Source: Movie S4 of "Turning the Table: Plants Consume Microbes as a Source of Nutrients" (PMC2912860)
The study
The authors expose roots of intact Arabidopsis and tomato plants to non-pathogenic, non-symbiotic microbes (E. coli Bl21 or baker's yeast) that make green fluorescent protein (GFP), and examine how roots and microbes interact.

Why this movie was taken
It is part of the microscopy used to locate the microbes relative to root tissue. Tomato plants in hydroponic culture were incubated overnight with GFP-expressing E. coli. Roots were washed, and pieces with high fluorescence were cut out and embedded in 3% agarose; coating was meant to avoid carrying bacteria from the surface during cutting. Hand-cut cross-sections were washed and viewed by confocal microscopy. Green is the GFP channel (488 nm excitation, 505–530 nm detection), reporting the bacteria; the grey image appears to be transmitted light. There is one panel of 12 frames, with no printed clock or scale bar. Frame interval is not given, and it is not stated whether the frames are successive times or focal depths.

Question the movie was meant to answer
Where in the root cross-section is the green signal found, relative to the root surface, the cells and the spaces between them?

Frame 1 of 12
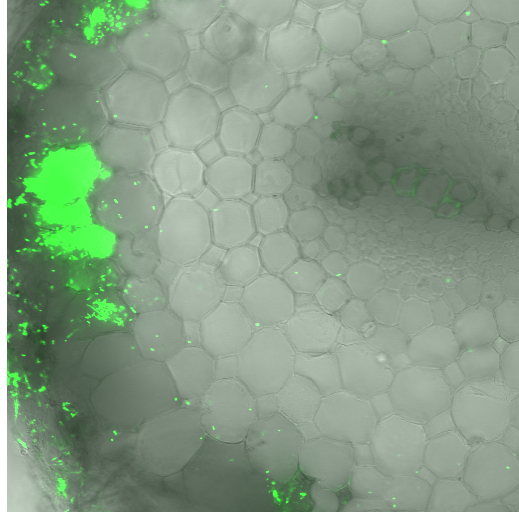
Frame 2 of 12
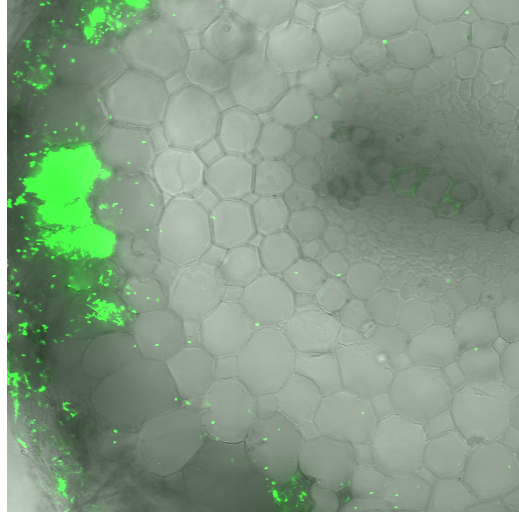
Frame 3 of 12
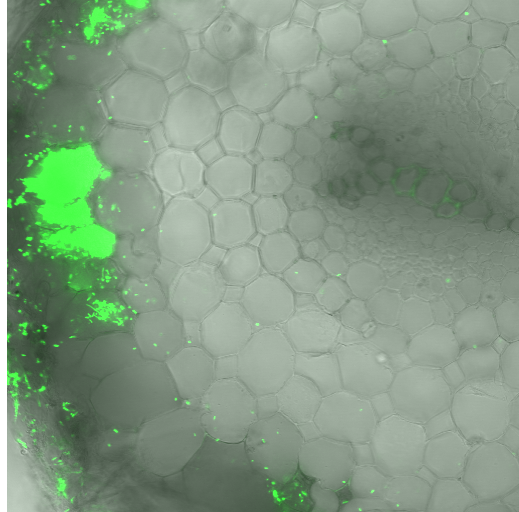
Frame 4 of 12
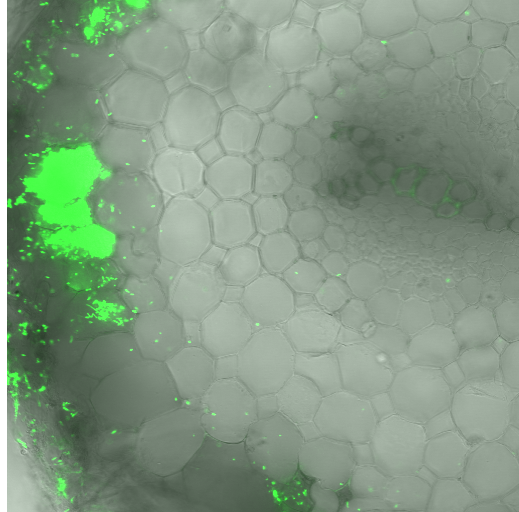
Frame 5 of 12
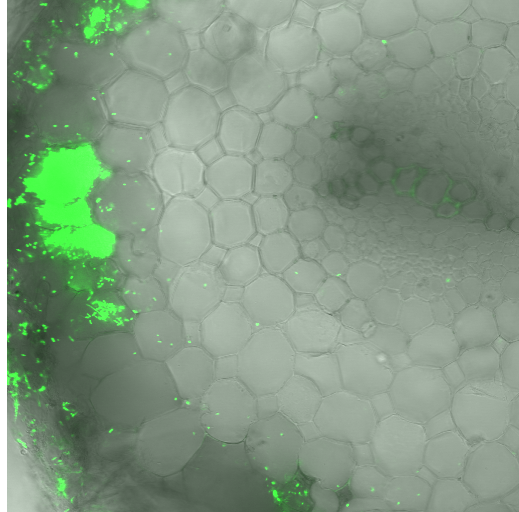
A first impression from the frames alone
Near all-or-none filling: packed compartments next to cells holding only a few rods. The frames show saturated, cell-sized masses with stable inner outlines directly beside cells with only sparse rods, rather than a gradient. Simple smearing or surface adhesion would tend to give a graded distribution. Inference: a few breached, dead or permissive surface cells let bacteria accumulate or multiply, while intact neighbouring walls contain them. Saturation hides the walls, so collapsed cells or enlarged gaps remain possible.

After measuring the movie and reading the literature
Bacteria pack some root cells, spare neighbours
In one tomato root slice, 3 of 11 traced outer compartments are crammed with glowing bacteria, 4 are part-filled and 4 almost empty, a patchiness the source paper's own figures already show.

Two tests came out partly against the first reader. The filling is not all-or-none: of 11 outer compartments traced by eye in this one section, 3 are packed, 4 part-filled and 4 almost empty. And the packed mass is not visibly walled all round: its inner edge follows walls better than 99% of shifted copies and its top edge marginally, but its outer and bottom edges do no better than chance. Viability and growth, which the interpretation needs, cannot be tested with these files.

What is seen is still striking. Red and blue are identical in this file, so red gives the transmitted image free of the green overlay. Beneath the solid green it shows three adjoining compartments with granular content and walls. Green covers 0.99-1.00 of each. Of five bordering cells, four hold 0.001-0.023; the fifth, below, is at 0.40, mostly dim signal. Loose rods then thin out inward from 0.027 to zero, so a step is accompanied by a mild gradient. Saturation at 84% of mass pixels sharpens the step and prevents counting. Granular texture alone is not decisive, since one nearly empty, folded cell scores similarly. Loose rods change position while the tissue stays aligned, so the frames are probably times and the rods float in cut cells (inference).

Cutting is unlikely to have made the masses: Movie S3, an uncut root, shows six packed blobs beside dark strips, and the paper's electron micrograph shows packed cells next to empty ones. Yeast movies show unequal loads without packing.

My reading is that bacteria filled the lumens of some outer cells before cutting and that inner walls held most of them back, about 70%. Gaps under collapsed outer tissue are the main rival, about 20%; bacteria among folded walls in Figure 4 fit it. Whether filled cells were alive, breached or dead is untested, and a motion test for streaming in S3 was inconclusive. The bath was about OD 2, so packing needs enrichment, by growth, trapping or flow; the movie does not choose.

The pattern is in the source paper: Figure 2A shows many such masses, Figure 1A shows patches, and the text calls uptake patchy and suggests cell-level control. Salmonella crowded inside single Arabidopsis root cells was reported earlier. Only the measurements here are new. Dye for cell death before cutting, a wall stain and two labelled strains would test the rest.

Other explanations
1. Enlarged gaps, or pockets between collapsed epidermis and cortex: about 20%, raised since the outer and bottom edges match no wall, B is flattened, and Figure 4B/C shows bacteria in wavy pockets outside cells. Against: A and C are cell-sized, walls separate parts of the mass, SEM shows filled cells.
2. Smear from cutting making the masses: about 5%. Against: uncut S3 and Figures 1A/D. It remains likely for some loose rods, and could give the mild inward gradient.
3. Saturation or bloom making the masses: under 5%. It sharpens the contrast, but the transmitted channel shows the granular fill independently.
Separate question, host state within lumen filling: living cells that took bacteria in (authors) versus breached or dead cells. About 25% versus 75% by judgement, untested. For living: authors' claimed streaming in S1-S3. My S3 displacement test was inconclusive: median peak 0.29, unrelated windows 0.19, known-shift control 0.88.

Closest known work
Nearest: PMC2912860 (source, opened), same pattern in Figures 1A, 1D, 2A, 2E/F and the word 'patchiness'; differs only in reading it as plant-controlled uptake. Nearest outside: PMC2386236 (opened in passages), GFP Salmonella in Arabidopsis with large numbers of motile bacteria inside single rhizodermal cells at 20 h, taken as proliferation; a pathogen and another host. PMC9375544 (opened in passages): GFP E. coli on tomato, mostly surface and intercellular, not seen in most epidermal cells; differs. PMC6164190 (opened in passages): rhizophagy review, possible excessive intracellular replication, no packing contrast. PMC4038436 and PMC5226731: abstracts only. PMC3115117: unavailable. Left as new: only per-compartment measurements for this movie, not a biological finding.

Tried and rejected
Strict all-or-none: rejected, 4 of 11 intermediate. No gradient at all: rejected, mild inward decline beyond the step. Masses walled on all sides: not supported, 2 of 4. Saturation hides walls: rejected. Focus series: not supported. Streaming in S3: inconclusive. Inner-edge widths (6.9-36.7 px) were scattered by loose rods and glow, so they do not prove a uniformly sharp edge. S3 transmitted walls were too dark to outline, so its blocks were not matched to walls. Cannot be run on these files: viability, wall stain, two-strain growth test. Searches for dead-cell lumen colonisation gave no direct match.

